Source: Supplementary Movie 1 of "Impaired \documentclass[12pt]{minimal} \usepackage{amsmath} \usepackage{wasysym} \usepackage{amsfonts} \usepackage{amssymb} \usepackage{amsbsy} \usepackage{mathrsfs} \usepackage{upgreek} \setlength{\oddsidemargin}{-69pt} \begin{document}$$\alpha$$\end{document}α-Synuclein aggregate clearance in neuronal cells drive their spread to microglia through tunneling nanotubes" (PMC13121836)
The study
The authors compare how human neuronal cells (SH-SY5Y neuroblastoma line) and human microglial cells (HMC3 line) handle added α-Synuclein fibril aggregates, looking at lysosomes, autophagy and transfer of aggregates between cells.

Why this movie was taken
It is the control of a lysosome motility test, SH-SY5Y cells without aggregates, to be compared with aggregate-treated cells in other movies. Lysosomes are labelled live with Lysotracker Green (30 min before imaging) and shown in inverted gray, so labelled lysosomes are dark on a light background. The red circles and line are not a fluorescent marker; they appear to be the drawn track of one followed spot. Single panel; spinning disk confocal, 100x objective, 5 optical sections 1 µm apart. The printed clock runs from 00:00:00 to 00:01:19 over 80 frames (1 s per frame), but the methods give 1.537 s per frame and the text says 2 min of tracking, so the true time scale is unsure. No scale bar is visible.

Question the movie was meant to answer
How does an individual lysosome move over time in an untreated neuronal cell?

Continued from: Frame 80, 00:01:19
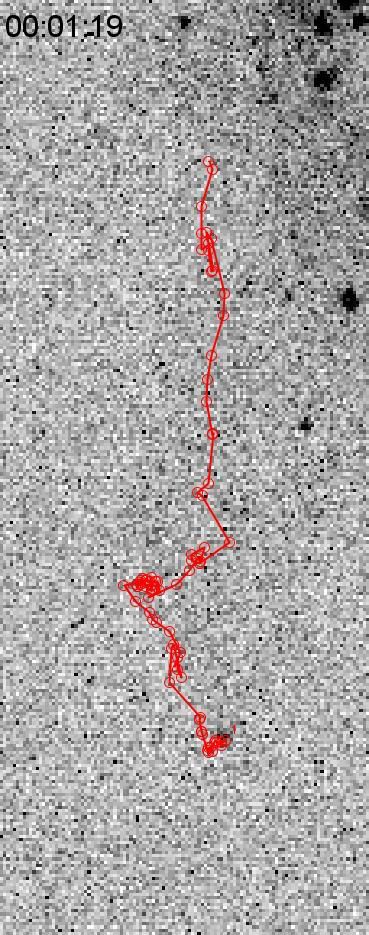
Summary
Lysosomes in this untreated SH-SY5Y cell retain Lysotracker, so they are acidic. From other work, kinesins and dynein move them along microtubules (PMC9452499), and opposing motors, ER tethers or crowded cytoplasm interrupt them (PMC10662051, PMC8316374). By the printed clock, the followed lysosome starts running within 2 s, brakes by 00:00:05 and reverses near 00:00:09. It then makes its longest outbound run, in bursts, until it turns and stalls at about 00:00:24. A short run ends at 00:00:30, and a loose stall of about 20 frames follows. It leaves on a new heading by 00:00:56, reverses and retraces its path before 00:01:06, makes one more fast step and brakes into a final pause that lasts to 00:01:19. It ends roughly forty diameters away, farther from the lysosome-rich region, so kinesin probably dominates if that region marks the cell's centre. An acidic neighbour, which also shuttles back and forth, and several large compartments move on independent schedules, which argues against drift or bulk flow.

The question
The movie answers this partly. One lysosome alternates fast, directed steps of up to about four diameters per frame with pauses, turns and reversals, yet makes a large net displacement. The frame at 00:00:15 shows the early reversal and persistent run, 00:00:30 the turn and escape from the first stall, 00:00:56 the clustered long stall and departure, and 00:01:19 the whole path and final pause. This pattern fits microtubule transport better than diffusion alone, although microtubules and motors are not labelled. Speed cannot be given because scale and frame interval are uncertain. A single chosen lysosome cannot establish typical behaviour or show any effect of fibrils.

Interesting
First, two acidic organelles pause at nearly the same place. The followed lysosome stalls just past its sharp turn at 00:00:24; the neighbour arrives within about a diameter of that site by 00:00:56, stays for about ten frames and then shuttles nearby. This could mark a microtubule crossing or an ER contact site. I am confident of the shared place but not of its cause; imaging lysosomes with labelled microtubules and ER would test it.

Second, reversals closely retrace the outbound path, around 00:00:09 and before 00:01:06. Opposing motors may alternate on one microtubule, or a stretched tether may recoil. I am confident of the retracing, but not of its cause. Faster imaging with acute inhibition of dynein or depletion of Arl8 would help.

Third, two large acidic compartments repeatedly touch and separate, and shortly before 00:00:56 they part in opposite directions, one back into the lysosome-rich region and one outward, so their contacts probably do not end in complete fusion. They could be docking, exchanging contents briefly or overlapping in depth. Confidence is moderate, because other large compartments come and go beside them and identities may be confused; separately loaded dextrans, a membrane marker such as LAMP1 and fast three-dimensional imaging would distinguish these.

